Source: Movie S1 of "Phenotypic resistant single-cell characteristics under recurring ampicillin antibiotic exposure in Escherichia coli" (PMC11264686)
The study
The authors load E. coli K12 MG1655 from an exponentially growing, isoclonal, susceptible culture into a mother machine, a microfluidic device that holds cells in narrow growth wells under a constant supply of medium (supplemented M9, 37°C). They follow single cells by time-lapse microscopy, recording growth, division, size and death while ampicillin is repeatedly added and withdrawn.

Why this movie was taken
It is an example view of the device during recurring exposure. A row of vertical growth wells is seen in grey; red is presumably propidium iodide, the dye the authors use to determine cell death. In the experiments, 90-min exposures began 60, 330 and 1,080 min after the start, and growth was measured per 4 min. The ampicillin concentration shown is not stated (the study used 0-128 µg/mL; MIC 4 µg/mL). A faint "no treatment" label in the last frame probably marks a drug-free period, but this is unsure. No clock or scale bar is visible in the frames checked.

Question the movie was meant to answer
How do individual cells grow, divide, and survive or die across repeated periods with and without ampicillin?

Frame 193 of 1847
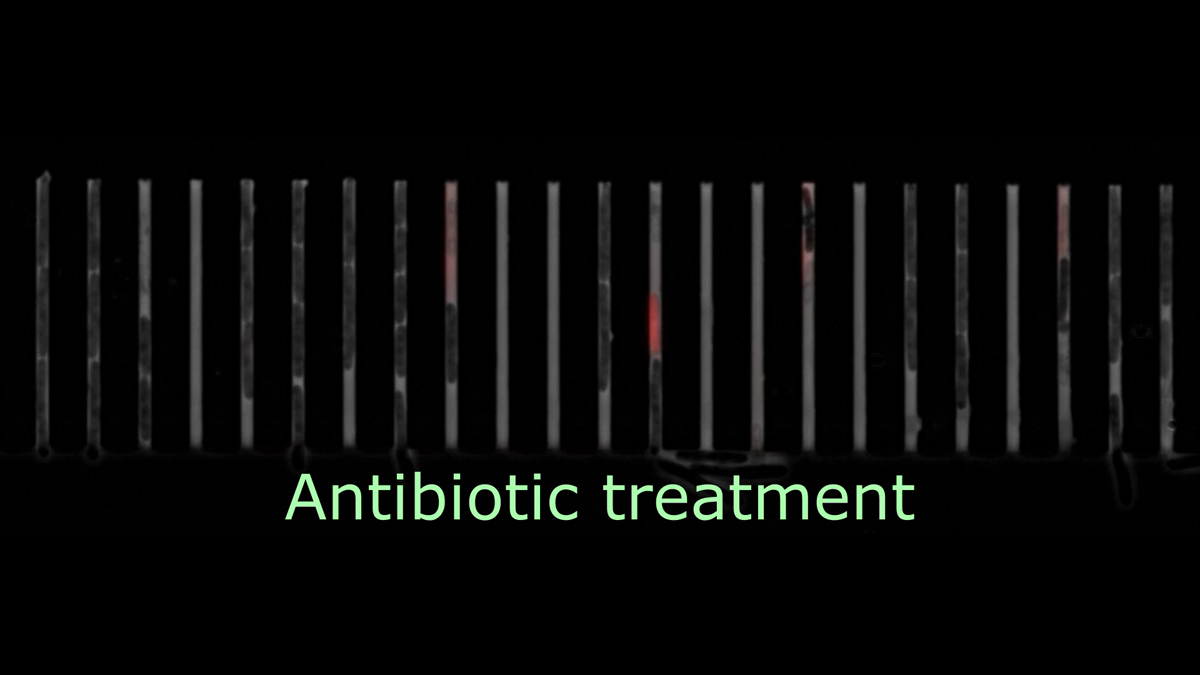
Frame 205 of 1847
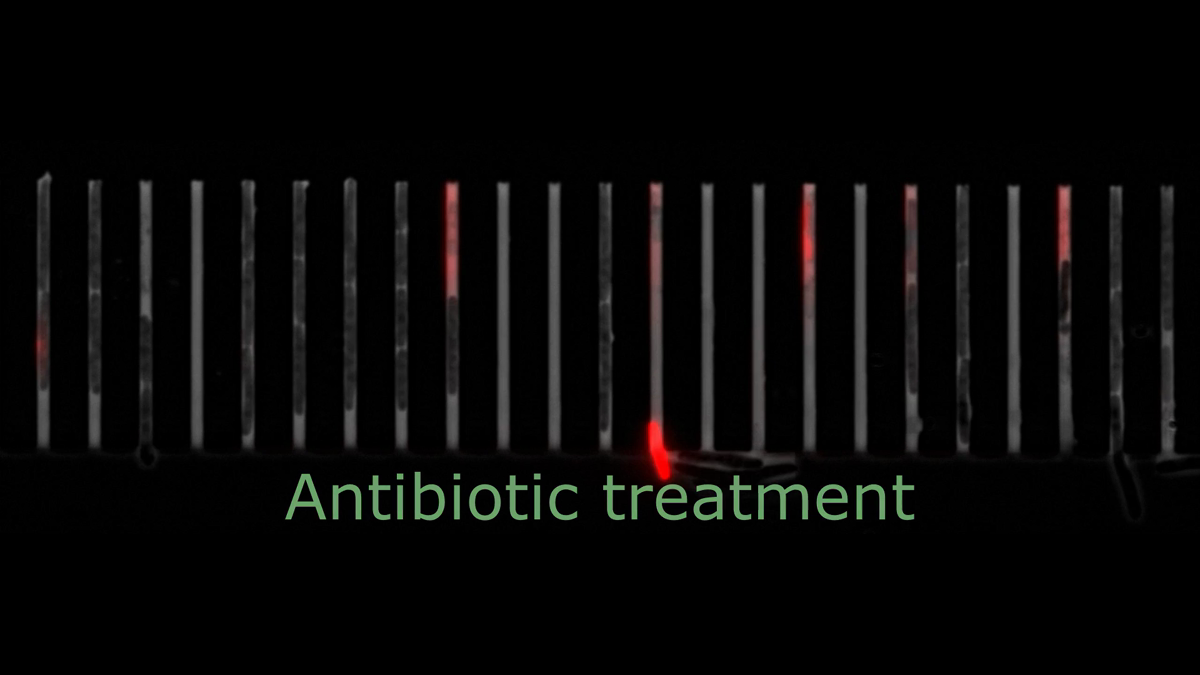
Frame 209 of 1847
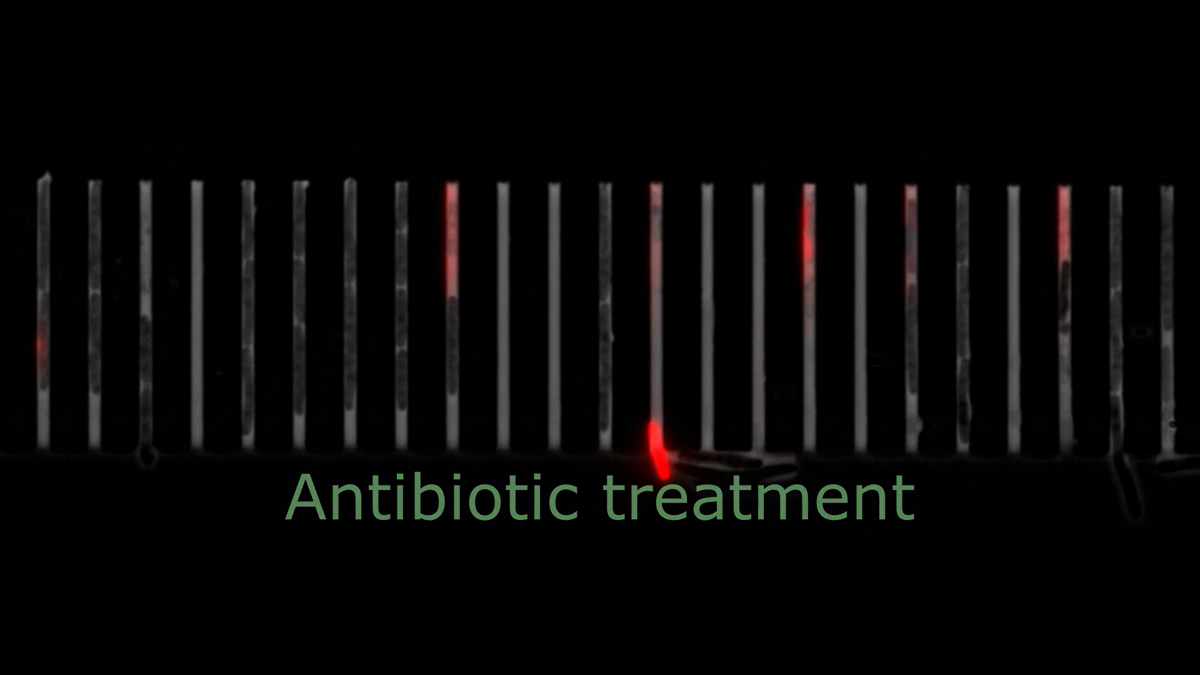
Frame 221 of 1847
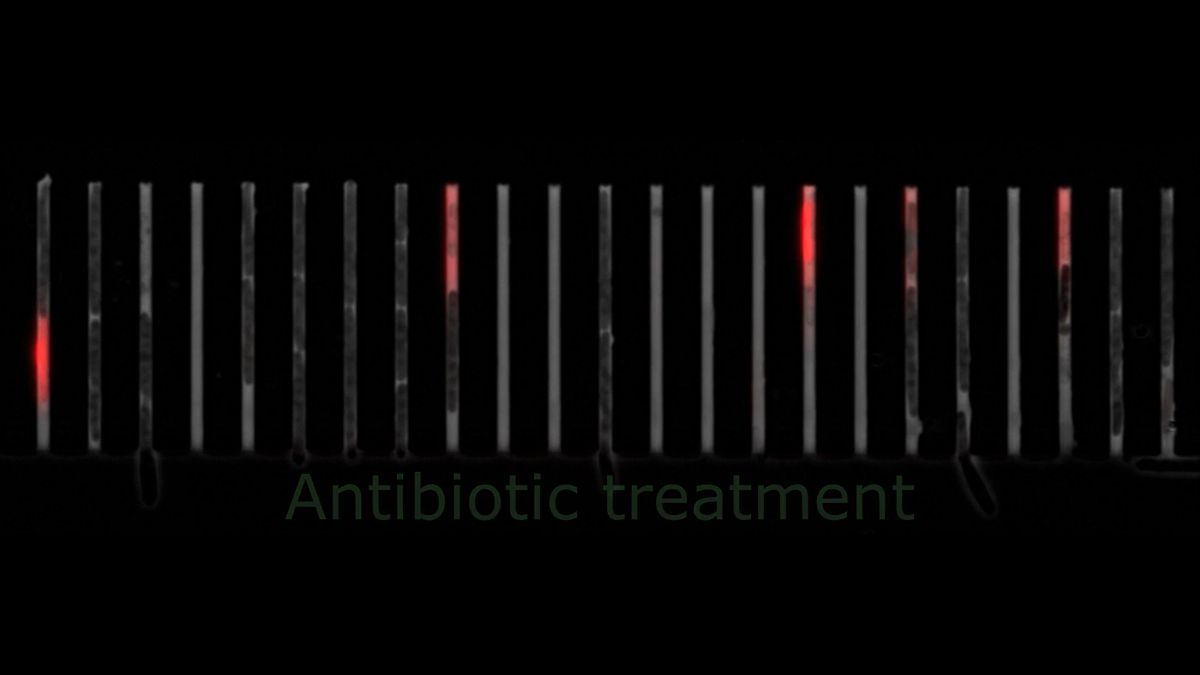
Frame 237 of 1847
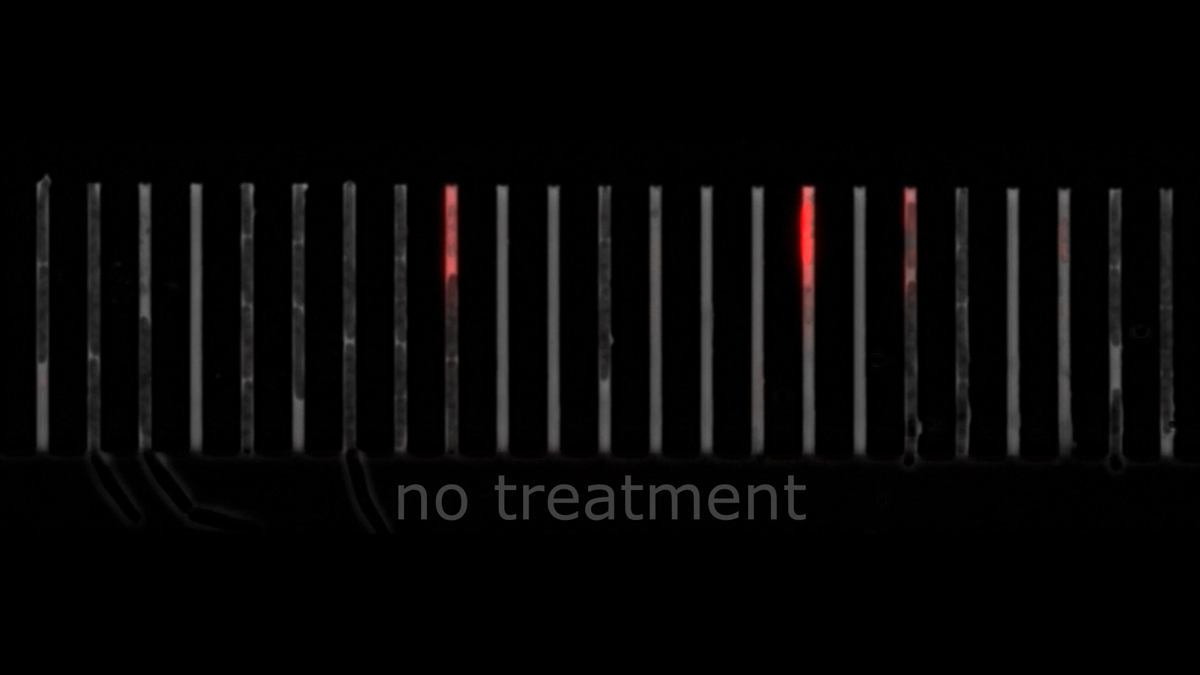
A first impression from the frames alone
One dye-poor, drug-bearing medium pulse may explain late staining in round 1 and shared dimming in rounds 2 and 3. Seen: in round 1 cells ghosted from about frame 153, but propidium iodide appeared only near 190, in several wells together and in cells already ghosted. In round 2 every corpse and the empty-well haze dimmed near 410 and recovered after 457. In round 3 all corpses dimmed from about 1725 and kept dimming. Lengthening and lysis began close to each low-dye phase. Known: dye binding to exposed nucleic acid is reversible and bleaching cannot reverse. Inference: free dye is low whenever drug medium first arrives, so dye-based death times would be delayed or missed just when killing is fastest. The low phases last different times, so the pulse is not identical in each round.

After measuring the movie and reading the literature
Death dye ran low across the device
The red dye that marks dead bacteria faded together in every measurable well of one view, and some cells that burst while it was low stained late or not at all, but whether the drug medium lacked the dye is untested.

What cannot be tested comes first. Free dye in the channel is below the display floor, there are no pump logs, and there is one movie. The only available test of the idea that drug medium itself lacked dye, the label timing, came out against it.

In this assay a dead cell is a red cell, so death times depend on a steady supply of propidium iodide. Here red behaves as a shared switch. No well of 23 is red before frame 186; 11 cross threshold at 189-193 and 18 by 205. Red then halves in 15 of 15 measurable wells at 417-441, and in 16 of 16 in round 3, 15 of them by 1753. In 17 quiet windows the same test gives 0-4 wells of 13-19. Recovery near 460 is incomplete: 9 of 15 wells regain half, three helped by new deaths, while 6 do not. Old corpses in w2, w8, w12 and w15 do recover, which bleaching cannot do. Equally bright objects dim unequally, which speaks against a lamp change. Dye leaving and rebinding DNA is the better, inferred, account.

Single cells show the consequence, in hand-picked boxes. With dye present, 6 of 6 lysing cells turned red within one or two 4-min time points. Of 6 that lysed in the first low phase, 4 stained when dye appeared, up to about 21 min late (w20 by little), and 2 never did; those two may simply have lost their DNA. In round 3 one ghost never stained and the other flushed briefly.

Ghosts cluster near the low-dye phases, the last two clusters roughly 10-40 min after dye falls. But dye falls about 19 min before label 2, and about 110 min after label 3 begins, when it has already ended. Most of label 2 and all of label 3 ran with dye. Misplaced labels, a dye-free bottle, or a disturbance from the air bubble placed at each switch all remain open; several losses look like expulsion. The first reader's lengthening was not recovered in six survivors, with a measure that detects an artificial 1.5-fold stretch, though single filaments could escape it.

The paper says PI was in the flowing medium and equates red with lysis. All seven figures were viewed and the supplement text read; none shows varying dye, unstained ghosts or label mismatch. Krämer et al. already report PI-negative lysed cells under constant perfusion. What is left is a technical caution from one field. Its effect on the published curves is untested.

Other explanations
1. Lamp, exposure or display change (~7%). For: all wells step together; clipped 8-bit display. Against: brightness-matched objects dim unequally (2 pairs; one pair uses edge pixels of saturated w22), haze goes in ~2 time points while corpses take ~40 frames, round 3 ghosts stay dark while w22 is bright.
2. Bleaching or DNA loss alone (~3%). Explains slow decay of w8, w11, w15 over hundreds of frames and perhaps never-stained w2 and w22; not the shared steps or recovery.
3. Slow dye entry into early ghosts (~5%). Against: ghosts lysed from ~165 to ~187 turn red nearly together (3 of 4 by 197), and 6 of 6 later lysers stain in 1-2 time points.
4. Dye-poor medium not tied to drug: dye-free tubing fill, new bottle, or a switch artefact (~45%). The authors put an air bubble at each change; whole-cell losses near 429-431 (w0, w2) and ~1738 (w1) look like expulsion, which a flow disturbance could cause. Fits the labels better.
5. Dye-poor drug pulse with misplaced labels (~40%). Needs a different label shift in each round.
Rivals 4 and 5 are two versions of the dye-supply account.

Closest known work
PMC5007472 (Krämer 2016; passages opened): constant PI perfusion of single cells in a microfluidic device under antibiotics. Same: PI as real-time death marker; lysed cells that lost their contents are PI-negative; DNA released at lysis stains immediately. Left as new: only that dye supply itself seems to vary here and delays staining in a few cells. PMC8372035 (passages opened): beta-lactam lysis; no dye-supply question. PMC6482146 and PMC4337318 (openings only): other limits of PI viability staining. Reversible PI-DNA binding is established knowledge.

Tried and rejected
Missing time points: no growth jump. Lamp change: brightness-matched ratios differ. Focus or phase brightness: stable. Channel red minus green: unusable, label text and floating corpses contaminate it. Chance co-dimming: quiet windows give 0-4 wells. Lengthening: septum spacing flat although a 1.5x control is detected. Constant label offset: rounds need different shifts.

